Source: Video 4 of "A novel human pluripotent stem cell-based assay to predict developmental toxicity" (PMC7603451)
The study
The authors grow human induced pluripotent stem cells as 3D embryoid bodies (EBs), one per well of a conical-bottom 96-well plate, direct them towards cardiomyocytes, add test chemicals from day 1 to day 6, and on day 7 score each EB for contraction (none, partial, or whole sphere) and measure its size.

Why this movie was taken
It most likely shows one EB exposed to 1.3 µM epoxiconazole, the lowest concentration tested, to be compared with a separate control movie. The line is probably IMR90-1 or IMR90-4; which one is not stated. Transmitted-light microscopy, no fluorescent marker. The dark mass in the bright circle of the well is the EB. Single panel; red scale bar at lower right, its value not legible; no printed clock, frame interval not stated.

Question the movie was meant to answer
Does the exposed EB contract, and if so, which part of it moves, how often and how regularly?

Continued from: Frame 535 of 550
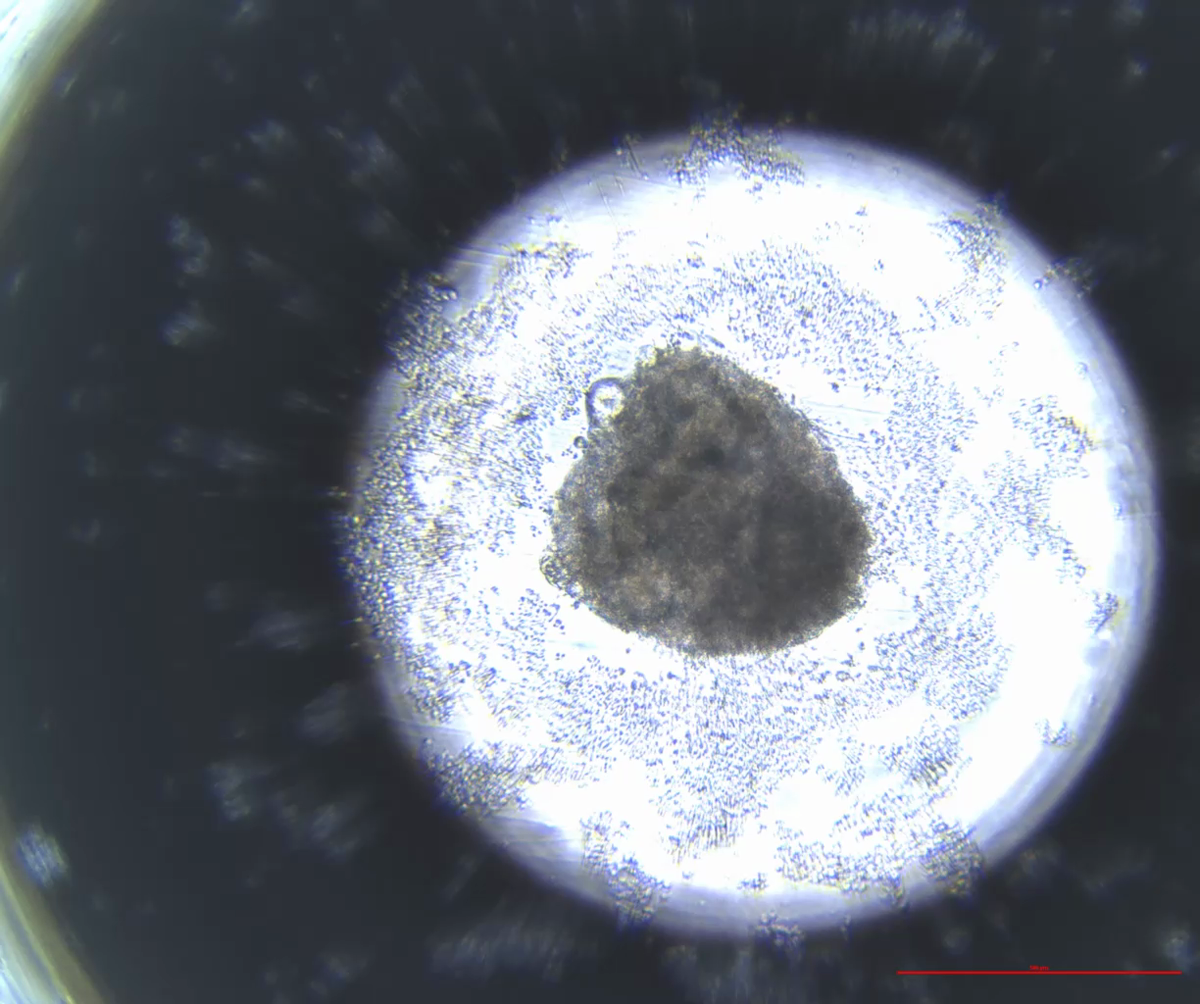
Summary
The embryoid body (EB) is a cohesive aggregate descended from pluripotent cells. To beat, it needs cardiomyocytes with sarcomeres, pacemaker activity that triggers calcium release, and gap-junction coupling that carries the signal through enough tissue to move it. In this movie the EB showed no visible mechanical output. In all 550 frames its outline, upper tip, marginal cells and thin-walled vesicle held their places to within about 1 µm. No region shortened and recovered, the EB's area stayed constant to within half a percent, and there was no contracture, collapse or visible shedding. The one brief movement, near frame 474, shifted the pale side of the EB by a fraction of a micrometre while the rim of the well jittered, so it was probably passive rocking. Faint changes in core texture came without margin movement and are more likely compression. The frame interval is not stated; at 25 to 30 frames per second, the movie would last about 18 to 22 seconds. The tissue was therefore quiet but physically intact. Too few cardiomyocytes, immaturity, weak pacemaking, poor coupling, a small founding aggregate, cool recording conditions or compound still present could each explain this, and transmitted light cannot separate them.

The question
The movie answers partly. There is no contraction, whole or partial, so no moving part, rate or rhythm can be given, and this EB would score as non-contracting; a later version of the assay watches each EB for up to 15 seconds [PMC10944425], probably no longer than this movie. The silence is convincing because the other four movies of the study all show moving EBs. In three of them beats can be told apart, each shifting the EB's edge by roughly 5 µm: one EB beats about every 33 to 41 frames, one in irregular groups, and one about every 100 frames with the motion strongest on one side. A beat of that size would have been plain here. Still not excluded are movements below about 1 µm, a patch hidden in the opaque core, and beats with pauses longer than the movie. The movie cannot attribute the silence to epoxiconazole: it shows one EB, its identity is uncertain, and which of the other movies is its matched control is not known. In later work with another cell line, epoxiconazole did not significantly reduce beating at any concentration tested [PMC10944425].

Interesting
1. A clear, thin-walled vesicle about 70 µm across sits on the pale margin and keeps its size. It is about three times as wide as the rounded cell beside it, so it is more likely an epithelial cyst than a bleb from one damaged cell. If it is endodermal, it would point to some non-cardiac differentiation, but that is a guess. Staining for E-cadherin, SOX17 and nuclei, with a membrane-integrity dye, would test this.

2. The EB is a small rounded triangle, about 530 by 470 µm, with a dense lobe opposite a paler side with loose cells. Three of the other EBs are clearly larger, roughly 700 to 900 µm, but one of similar size still beats, so size alone does not explain the silence. Poor growth, a small start, uneven differentiation, or how the EB lies in the conical well are all guesses. Measuring the same EBs from day 0 to day 7, then sectioning and staining for troponin T and a proliferation marker, would separate these.

3. Many small particles surround the intact EB and stay put. They are probably shed or dead cells and debris, deposited before filming. Similar particles lie around the beating EBs in the other movies, so their presence is not a sign that this EB is poisoned; their amount might be. Live/dead staining and LDH release, compared with matched vehicle wells from day 1 to day 7, would show that.

